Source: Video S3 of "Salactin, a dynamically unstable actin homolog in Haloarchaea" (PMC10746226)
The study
The authors identify Salactin, a protein with a predicted actin fold, in the salt-loving, rod-shaped archaeon Halobacterium salinarum. They image tagged Salactin in living cells, study the purified protein in vitro, and test what happens to cells lacking the gene.

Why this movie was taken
It is part of the live-cell description of Salactin, using HaloTag as a second tag besides msfGFP. Cells make Salactin-HaloTag from a plasmid with a strong constitutive promoter, in addition to their untagged native Salactin (probably strain hsJZ86). The tag is labelled with the dye JF549, so the single greyscale channel shows tagged Salactin (bright = more signal). Cells lie under an agar pad at 37 °C and are imaged by HiLo fluorescence (561 nm laser). Scale bar 4 µm. No clock is printed; the methods for this type of imaging give one frame every 30 s for 30 min to 1 h, so 61 frames would fit 30 min, but this is not stated for this file.

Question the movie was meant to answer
Where is tagged Salactin in the cell, and does its distribution change over time, and how?

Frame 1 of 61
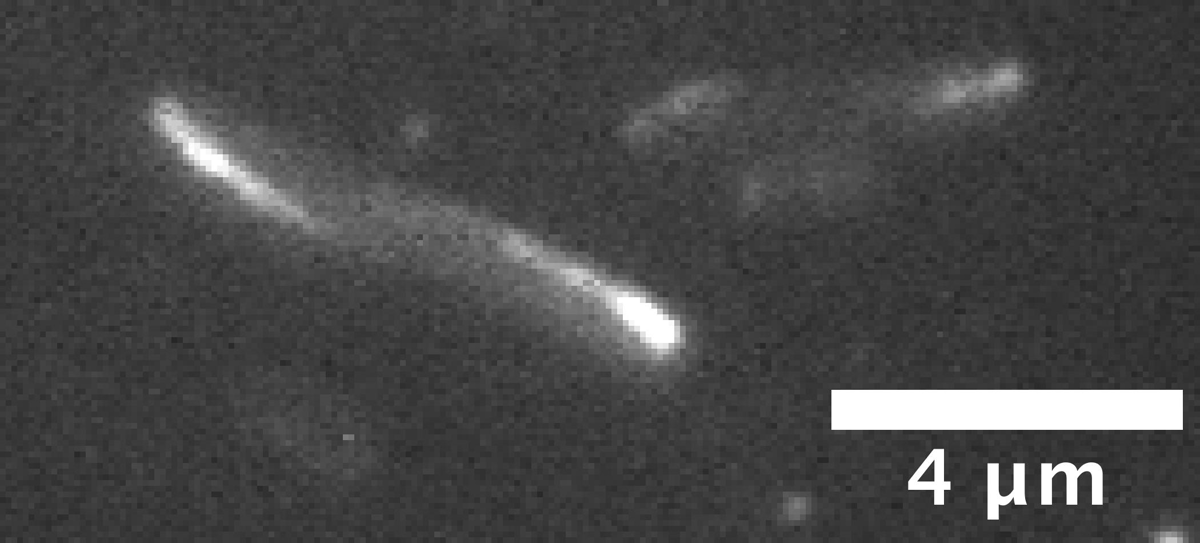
Halobacterium salinarum is a rod-shaped archaeon living in near-saturated salt, and Salactin is its predicted actin-fold protein. Actin-family proteins typically bind ATP, assemble into filaments and come apart after hydrolysis. Depending on the protein, this yields stable cables, treadmilling or repeated growth and collapse, as in the plasmid-segregating bacterial actin ParM (PMC3794156). The movie asks which behaviour Salactin shows in living cells, and where. Native Salactin is also present and probably co-assembles with the tagged copies; the strong promoter raises the total pool, which could favour assembly.

In the long cell, about 6.7 µm from end to end, Salactin is already polymerised into two linear structures, one at each pole. Each runs brightly for roughly 2.3 µm inward, which suggests assembly is organised from the poles, though one frame cannot show direction of growth. One pole holds a compact, very bright mass with a thinner tail, probably several filaments bundled or overlapping; beyond this tail a much dimmer stretch continues along the cell edge to about 4 µm from the pole, probably a longer, thinner filament. The other pole carries a more even, slender filament. Faint haze fills the rest of the cell, consistent with unassembled Salactin or short, unresolved polymers. The neighbouring cells carry much dimmer, short streaks, perhaps because they express or label less Salactin-HaloTag, or lie out of focus.

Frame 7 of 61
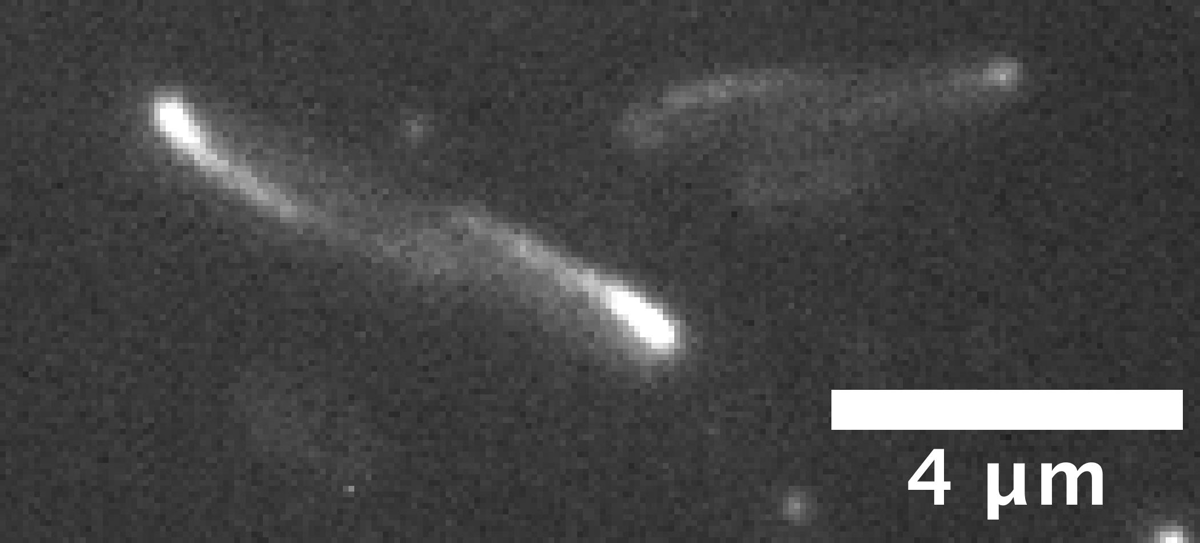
Salactin is being rearranged within minutes (about 3 if frames are 30 s apart), so these filaments are dynamic rather than fixed cables. In the long cell, the slender filament loses roughly 0.5 µm from its midcell end, mostly at the start, while Salactin builds up steadily at its pole. A thinner, dimmer tail then partly extends again.

At the opposite pole the bright mass persists, but its filaments are partly lost in a single step at frame 5: the dim stretch that reached about 4 µm from the pole vanishes past midcell, and the brighter stretch behind it fades by about a quarter. A remaining filament still reaches about 3 µm, and its bright inner end creeps a little farther toward midcell. Losing one length while another stays suggests that the array holds filaments of unequal length that can fail separately. Such unlike changes within one cell argue against bleaching or a uniform focus shift.

In the dim neighbouring cell, one streak elongates along the cell as the streak at the far end shrinks to a polar spot with a faint tail.

Growth probably reflects subunit addition, but the site is unresolved: it could be the inner tip or the pole, pushing polymer inward. The polar build-up could be new assembly or existing filaments sliding and bundling there.

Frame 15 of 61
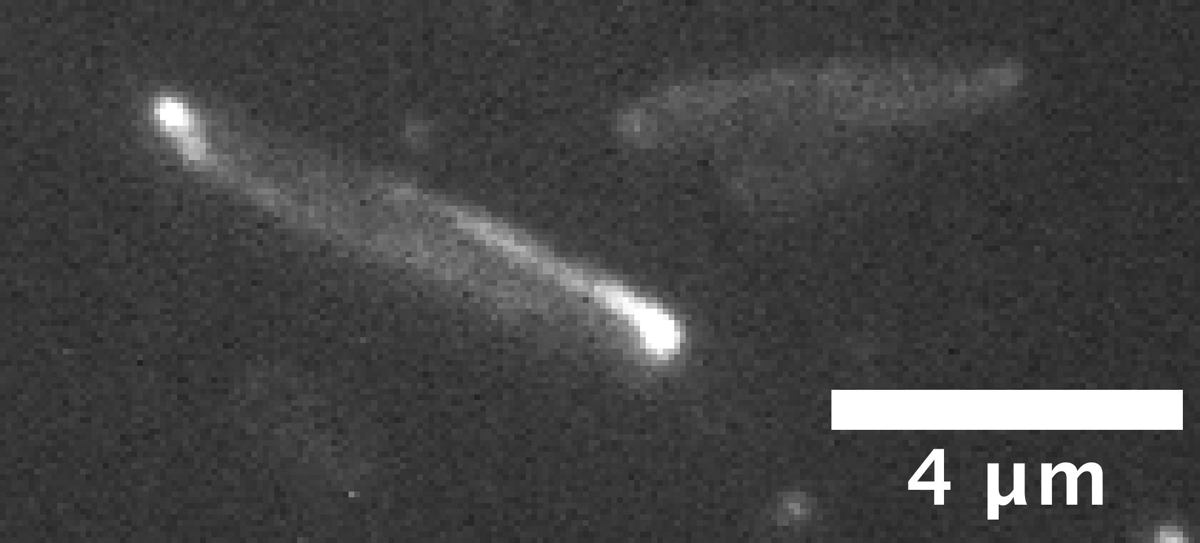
The two polar arrays now behave in opposite ways: one comes apart while the other grows, within about 4 min if frames are 30 s apart. At the formerly slender filament's pole, Salactin dims along most of the filament, abruptly at frame 10, leaving a compact polar spot and a faint tail along its cell edge that can be followed toward midcell, perhaps a single thin filament. Signal through midcell rises as this polar region loses about a quarter of its own, while the cell's total stays nearly constant, so Salactin is redistributed rather than bleached. Released subunits, short fragments and thin filaments could all contribute.

At the opposite pole a dim leading filament advances steadily by about 0.85 µm, past midcell, while the bright mass becomes shorter and rounder. The bright stretch lying along it also gains about 0.5 µm toward midcell. The array therefore probably holds a shorter, thicker set of filaments beside a longer, thinner one, each extending. Insertion at the pole could push them inward, or each could add subunits at its own tip.

The dim neighbour's streaks also fade: one end briefly forms a short streak, then Salactin becomes mostly diffuse. Repeated growth and loss now seems likelier than stable cables.

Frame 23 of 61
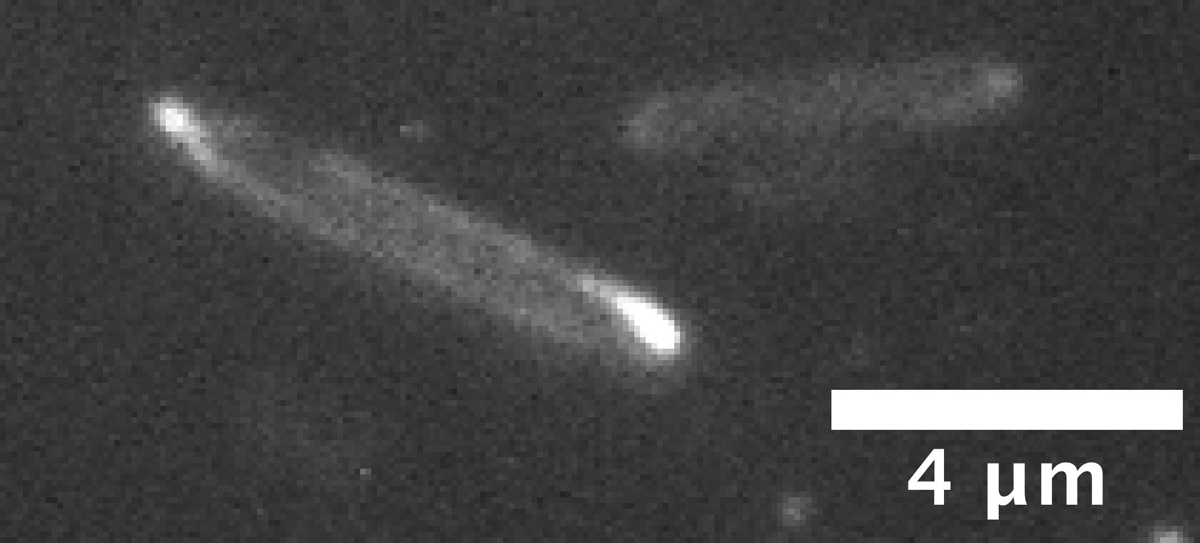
One of the long Salactin filaments collapses in a single step after a slow, sustained phase, the behaviour expected of dynamic instability. At the brighter pole the bright, shorter filament extends to about 3.4 µm by frame 19 and holds there to frame 21. By frame 22 about 2 µm of it has gone, leaving the polar mass and a stub of about 1.5 µm; if frames are 30 s apart the loss took no more than half a minute, tens of times faster than growth.

The loss is selective. The dimmer filament beside it survives and keeps lengthening at about 0.1 µm per frame, to roughly 4.6 µm from the pole, well past midcell. Filaments in one array therefore switch to disassembly individually. This, with the cell's steady total signal, argues against bleaching or defocus, although severing cannot be separated from loss at an end. The polar mass brightens and elongates by about 0.4 µm around the collapse, so some released Salactin may be re-assembled there.

At the opposite pole, Salactin rebuilds a short filament of about 1 µm, which then dims to a smaller spot with a faint tail, while a dim line along that side's cell edge becomes clearer, probably a thin filament reaching past midcell. The dim neighbour stays mostly diffuse.

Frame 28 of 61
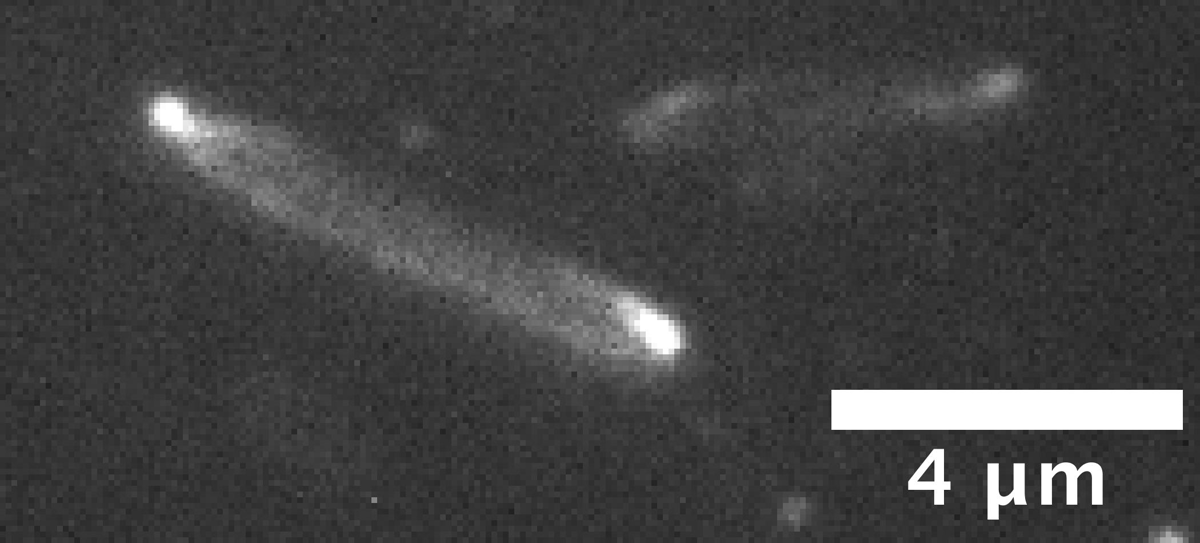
The longest Salactin filament now fails. The dim filament that outlived the earlier collapse at the brighter pole keeps extending along the cell edge at about 0.1 µm per frame until, at frame 27, it is about 5 µm long and its tip lies within 2 µm of the opposite pole. One frame later it has vanished along its whole length, again a loss far faster than growth. Meanwhile the bright stub beside it reaches 1.6-1.8 µm, then thins and is left as a mass of about 1 µm with a dimmer extension. Material sliding out of the mass could explain the thinning.

Midcell signal falls at the collapse while both polar regions brighten, and the cell's total stays steady. Salactin released from the long filament was therefore probably taken up quickly by polymer at both poles instead of lingering as haze, and a focus change is unlikely to explain it. The opposite pole had already been gaining Salactin and continues to do so, with faint lines running from it along both cell edges.

In the dim neighbour, diffuse Salactin assembles into streaks of about 1 µm at both ends by frame 28, as its midcell haze fades. This suggests polar filaments draw down a shared subunit pool, and that each cell cycles on its own schedule.

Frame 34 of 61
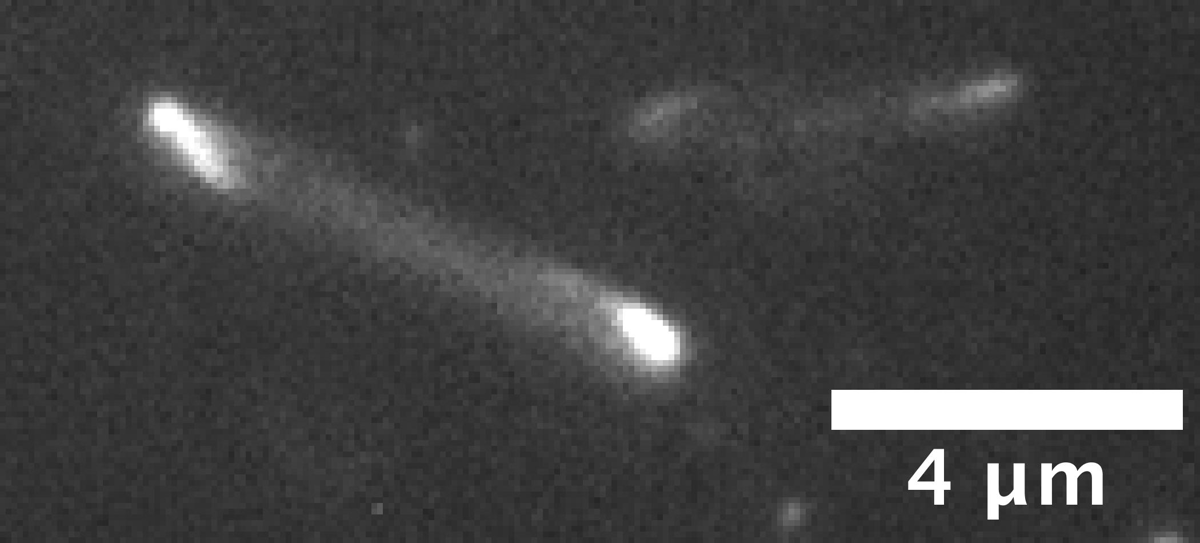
Salactin starts a growth phase at the formerly slender filament's pole while three dim filaments are lost one after another. The bright polar spot elongates steadily by about 0.4 µm, to roughly 1.2 µm, at about 0.08 µm per frame, or 0.15-0.2 µm/min if frames are 30 s apart. Because it is bright along its length it may be a bundle, and it probably grew from seeds kept in the spot; whether subunits join at the pole or the inner tip remains unresolved.

The same pole also sends a thin filament along the opposite cell edge, which reaches about 2.2 µm by frame 32 and is gone at frame 33. At the brighter pole a faint edge filament extends to about 2.1 µm, then disappears at frame 32. Last, a dim line that ran along the other edge for nearly the whole cell, probably a long filament, vanishes between frames 33 and 34. Each loss takes one frame, against many for growth, as expected for dynamic instability.

Midcell signal drops at the last loss and both poles brighten, so the released Salactin probably joins polar polymer rather than remaining as haze; a slight focus change may exaggerate that frame. In the dim neighbour, one streak becomes slimmer and slightly longer while the other dims.

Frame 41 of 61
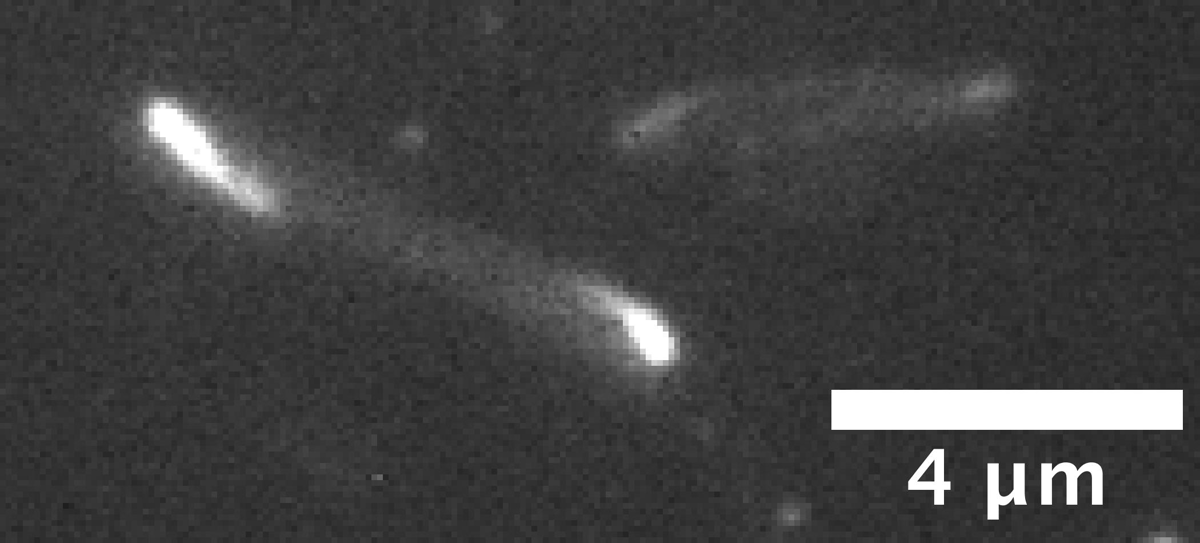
Salactin at the formerly slender filament's pole stays in its growth phase: the filament extends from about 1.3 to 1.9 µm at a nearly constant 0.08 µm per frame, or 0.15-0.2 µm/min if frames are 30 s apart, far slower than the earlier collapses. Its bright part lengthens from the pole behind a thinner distal end, as expected if the bundle holds filaments of unequal length.

Midcell signal falls only in the first two frames, to frame 36, then stays near the same low level as growth continues. The later growth is therefore probably not fed simply by draining the haze. Instead the opposite pole loses Salactin as this pole gains it. There a dim edge filament reaching about 2.3 µm from the pole disappears at frame 39, and at frame 41 the mass, which had stretched to about 1.3 µm, thins to a slim core with a dim tail. With the cell's total steady, subunits released at one pole were probably recaptured at the other, through a soluble pool that stays low.

In the dim neighbour, the longer streak shrinks to a faint polar spot as haze spreads along the cell, while the other streak remains, so poles also act separately there.

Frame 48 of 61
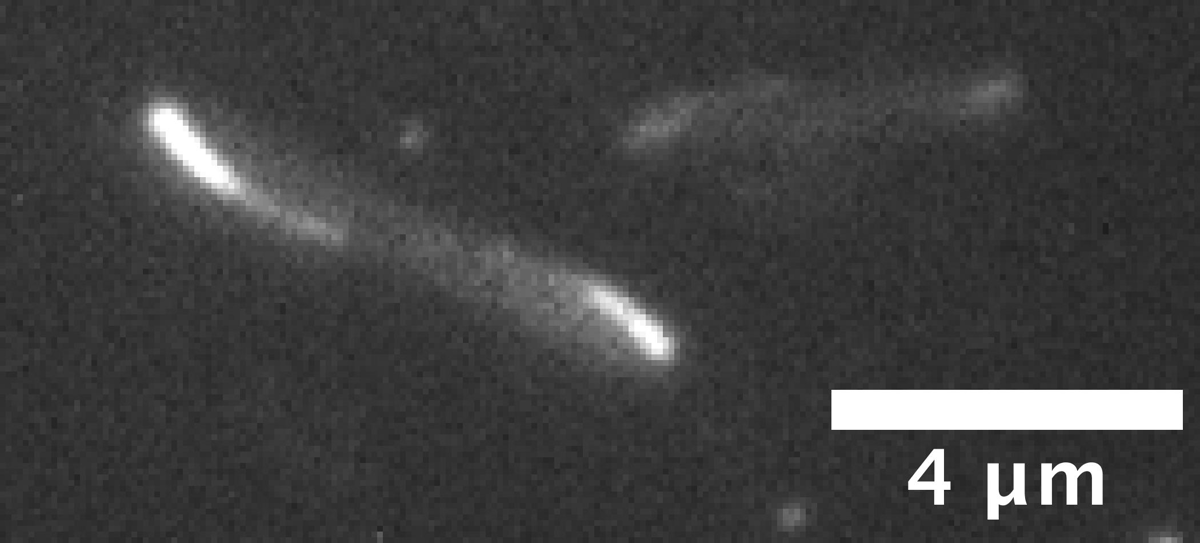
Salactin at the formerly slender filament's pole continues its long growth phase in its leading filament, which extends from about 1.9 to 2.7 µm, near 0.1 µm per frame, or about 0.2 µm/min if frames are 30 s apart. The bundle behind it does not keep up: between frames 42 and 43 its bright stretch drops back from about 1.8 to 1.45 µm in one step, exposing the thin, dim leader, which goes on growing. Part of a bundle can thus collapse while a neighbouring filament continues, so switching to disassembly is a property of single filaments or small groups; the site of subunit addition is still unresolved.

The opposite pole finishes its partial loss by frame 43, when a core of roughly 0.7 µm remains. It rebuilds to about 1.2 µm by frame 45, then the thick mass becomes a slim, even filament by frame 48. From frame 43 a dim filament also extends from this pole along the cell edge, from about 1.8 to 2.4 µm at slightly over 0.1 µm per frame. The added signal beside the slim filament at frame 48 is therefore at least partly new polymer, and material leaving the thick mass may have slid into it or been reused.

In the dim neighbour, one streak briefly lengthens at frame 43, then both fade and weakly return.

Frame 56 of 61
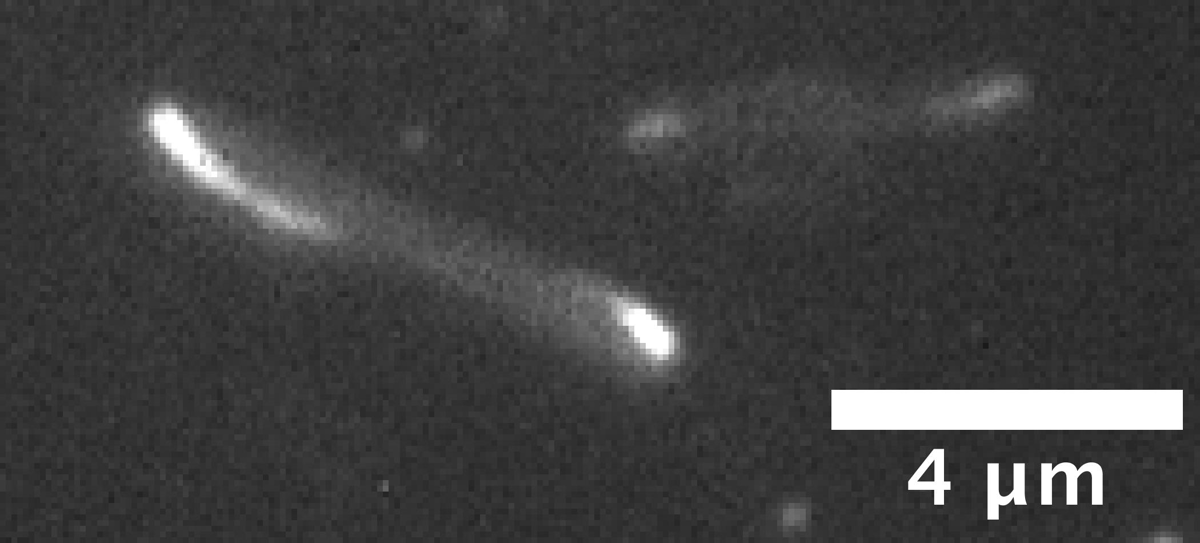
Both poles lose a long Salactin filament, at different moments, each in one frame after many frames of growth. At the brighter pole the dim filament along the cell edge keeps extending from about 2.4 to 3.2 µm by frame 55, at 0.12 µm per frame (about 0.24 µm/min if frames are 30 s apart), while the slim filament at its base reorganises into a polar mass. By frame 56 the long filament has vanished, leaving about 0.9 µm of bright mass, probably the seed for regrowth. The brighter inner end travels with the advancing tip, so it does not by itself show insertion at the pole.

At the opposite pole the leading filament reaches about 2.8 µm at frame 50 and is gone at frame 51. A fainter filament is still traceable to about 2.3 µm by frame 52; it then brightens and extends to about 2.5 µm by frame 56. This looks less like rescue of the lost filament than a shorter neighbour, hidden until then, taking over the lead, thickened by new assembly or by filaments sliding out of the thinning polar bundle.

In the dim neighbour, Salactin gathers into a longer streak at one end and a compact one at the other as haze weakens, consistent with reassembly from its pool.

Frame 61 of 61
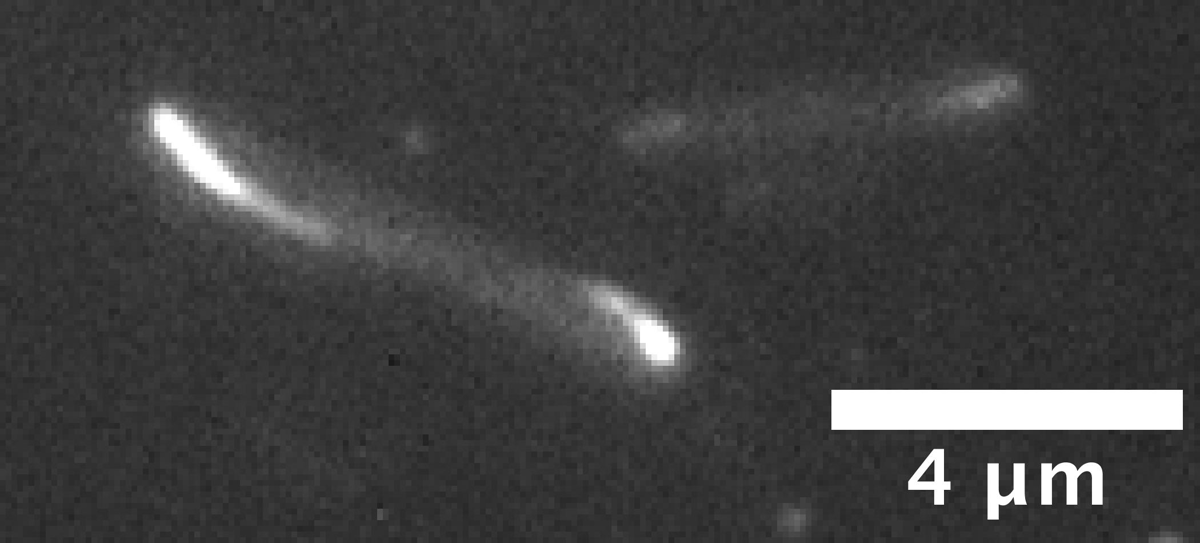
Salactin reassembles at the brighter pole on the mass that survived the last collapse, as expected if this remnant acts as a seed. After a frame's pause the bright part lengthens from about 0.9 to 1.2 µm, mostly by frame 58, and then nearly stops. It grows into a dim stub that already reached about 1.4 µm and does not itself get longer, so filaments are probably thickening or sliding along existing polymer here, rather than a new tip advancing. By the end a dimmer filament projects from a compact polar core.

At the opposite pole the leading filament holds near 2.6 µm, a pause rather than growth or collapse, while the polar bundle thickens again. Both poles can thus hold polymer at once. In the dim neighbour, one streak fades in the last frame while the other persists.

Overall, tagged Salactin forms pole-based filaments that extend slowly toward midcell and collapse abruptly and individually, consistent with dynamic instability. A ParM-like role in moving DNA is possible, but this movie shows no DNA and leaves the site of subunit addition open.

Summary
Salactin in the long *Halobacterium salinarum* cell assembles into filaments based at both poles, which extend slowly toward midcell and are then lost abruptly, one or a few at a time. Times assume 30 s per frame. At the start each pole carried a bright filament of about 2.3 µm. One was mostly lost by about 4.5 min. From the other pole two filaments of different brightness grew along the same cell edge: the brighter reached about 3.4 µm and lost about 2 µm in one frame at 10.5 min, while the dimmer kept growing to about 5 µm and vanished at 13.5 min. Three more dim filaments were lost at 15.5-16.5 min. One pole's spot then grew into a bundle whose leading filament reached about 2.8 µm before being lost at 25 min; a 3.2 µm filament from the brighter pole was lost at 27.5 min. Growth ran at about 0.15-0.25 µm/min. The cell's total signal stayed nearly constant while midcell and the poles exchanged it, so filaments probably share a pool of subunits. The dim neighbour also alternated between polar streaks and diffuse Salactin.

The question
Tagged Salactin lies in filaments and compact masses at the cell poles, in long dim filaments along the cell edges, and in a diffuse pool, and this distribution changes over minutes. The movie answers clearly for this one bright cell: growth over many frames (5-27, 28-50 and 43-55) contrasts with loss within one frame (21-22, 27-28, 50-51 and 55-56), as expected for dynamic instability. The steady total signal and the survival of neighbouring filaments argue against bleaching or defocus. It answers only partly how this happens: the site of subunit addition, severing versus end loss, and ATP's role stay open. The brightest polar masses saturate the display, so amounts there are underestimated. Overexpression and the tag may alter lengths and rates.

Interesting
1. Filaments in one polar array behaved independently: the two growing along one edge advanced at different rates (about 0.10 and 0.065 µm per frame) and collapsed separately (frames 22 and 28), and part of a bundle dropped back while its leader grew on (frame 43). Each filament may switch state by itself, for instance by losing its own stabilising cap. Independence is fairly clear, the cause is not. Photobleached marks or two-colour pulse-chase HaloTag labelling would show where each filament adds subunits; ATPase-dead Salactin would test the switch.

2. A bright polar remnant survived each major collapse and preceded regrowth (frames 22, 28 and 56), and polar signal rose as long filaments vanished at frames 28 and 34. It could be a stable seed or a polar nucleating complex that recaptures subunits. Survival is clear, but seeding is only moderately supported. FRAP of the remnant, together with a search for polar binding partners by proximity labelling or pull-down, would help.

3. Long filaments ran along the cell edges, and filaments from one pole could use either edge (frames 15, 27, 32 and 50). Salactin may bind the membrane, be excluded by the nucleoid, or simply be stiff and pressed against the wall. Confidence is low from one cell in projection. 3D super-resolution imaging with membrane and DNA dyes could separate these.

